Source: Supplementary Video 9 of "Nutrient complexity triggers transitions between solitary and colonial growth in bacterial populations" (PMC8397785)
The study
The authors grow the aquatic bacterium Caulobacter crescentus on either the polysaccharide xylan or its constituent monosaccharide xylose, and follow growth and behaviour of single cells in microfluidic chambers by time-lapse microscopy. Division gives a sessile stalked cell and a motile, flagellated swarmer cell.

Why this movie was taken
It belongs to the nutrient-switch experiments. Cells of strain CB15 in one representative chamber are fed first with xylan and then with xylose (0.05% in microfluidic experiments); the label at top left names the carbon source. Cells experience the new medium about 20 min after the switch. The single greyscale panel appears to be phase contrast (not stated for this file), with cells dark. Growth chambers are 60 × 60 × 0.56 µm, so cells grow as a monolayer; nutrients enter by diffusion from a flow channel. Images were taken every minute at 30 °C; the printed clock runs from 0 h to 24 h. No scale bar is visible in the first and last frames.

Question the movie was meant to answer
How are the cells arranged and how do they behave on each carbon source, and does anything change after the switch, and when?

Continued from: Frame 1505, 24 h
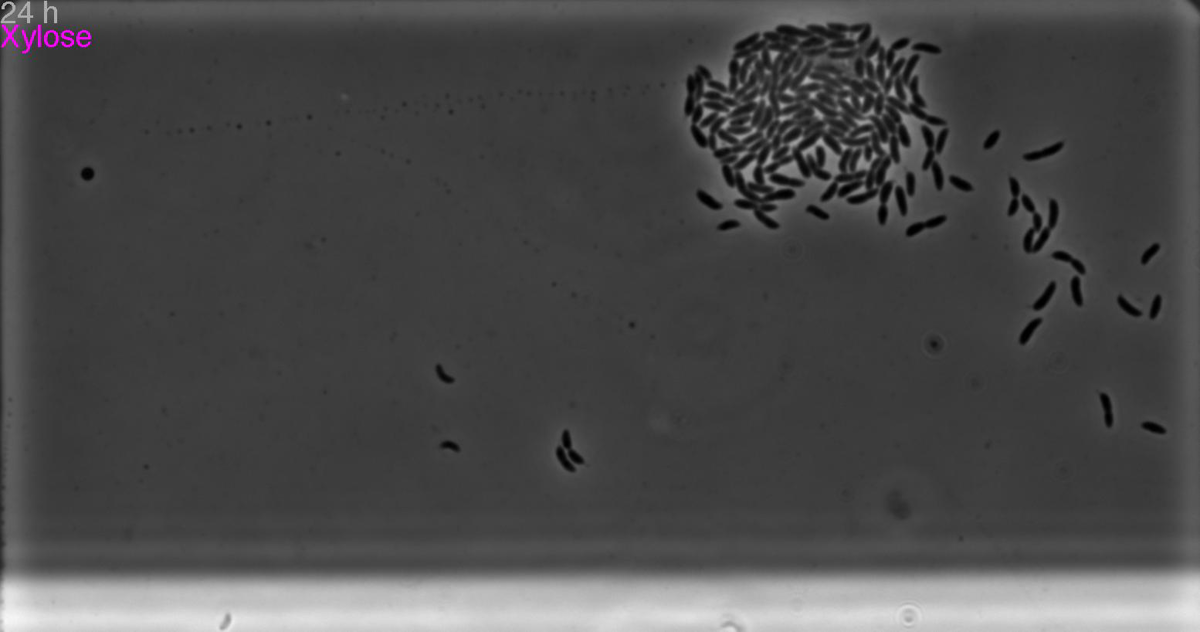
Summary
Caulobacter must cut xylan into fragments outside the cell, whereas xylose can be taken up directly. On xylan, the deepest founder lengthened, grew a probable stalk and probably divided by 4 h. By keeping its daughters it built a clonal monolayer of about 15 cells at 13 h, about 30 at 16 h and at least 100 by 22 h, doubling roughly every 3 h. No cell was seen joining it. Near the mouth a second stalked cell resettled mid-chamber soon after 5 h, lost one daughter soon after 9 h, then kept its later ones and founded a family of about eight cells by 21 h. The other chamber founders hardly grew. Late on xylan, the small family shed a cell and one weakly attached founder vanished.

The label changed to xylose at about 22.7 h. The large colony kept expanding for about 50 min, then began releasing cells within minutes, in bursts. The small family fell from about seven cells to three. Released cells peaked at about 30; by 24 h roughly 20 lay mostly on one side of a loosened colony, and departures had nearly stopped.

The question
Largely answered. On xylan, growing lineages form compact groups by dividing and staying together, not by aggregating (13 and 22 h frames). After the switch, both groups begin to disperse during clock hour 23, about 50 min after the label and so roughly 30 min after xylose should have arrived; scattered cells persist at 24 h. Most of the large colony remains. Companion movies help with cause. A chamber switched from xylan to xylan keeps its groups growing and intact for about two and a half hours, so the switch itself does not scatter them. A chamber switched from xylan to no carbon source also sheds cells, so losing xylan, and not xylose as such, may be the signal. Some shedding here preceded xylose, and released cells drifted together, so flow may still carry them. This chamber cannot separate swimming from lost adhesion, or show that cells share xylan fragments.

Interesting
1. Several founders stayed undivided throughout, beside growing families. They may be dormant, damaged or poor enzyme producers. The lack of growth is clear, its cause is not. Viability dyes, a xylanase reporter and longer xylose feeding would separate these.

2. The deep lineage grows faster, but it did so before it had neighbours. As a single cell after 2 h its founder doubled in a little under 3 h, while the second lineage took about 4 h both when solitary and later as a small family. Sharing of fragments is therefore not needed to explain the gap; lineage or position could. I am fairly sure of the rates, less of the cause, with one family of each kind. Tracking single-cell elongation against neighbour number on xylan and xylose, with added xylanase, would test it.

3. Leavers include long, pinched cells, and two carry probable stalks. Dispersal may therefore involve loss of adhesion as well as swarmer swimming. I am fairly sure of their shapes, less of the mechanism. Holdfast labelling, faster imaging through the switch, and flagellum or holdfast mutants put through the same switch would help. Comparing the same mutants on a switch to no carbon source would show whether both dispersals use one mechanism.

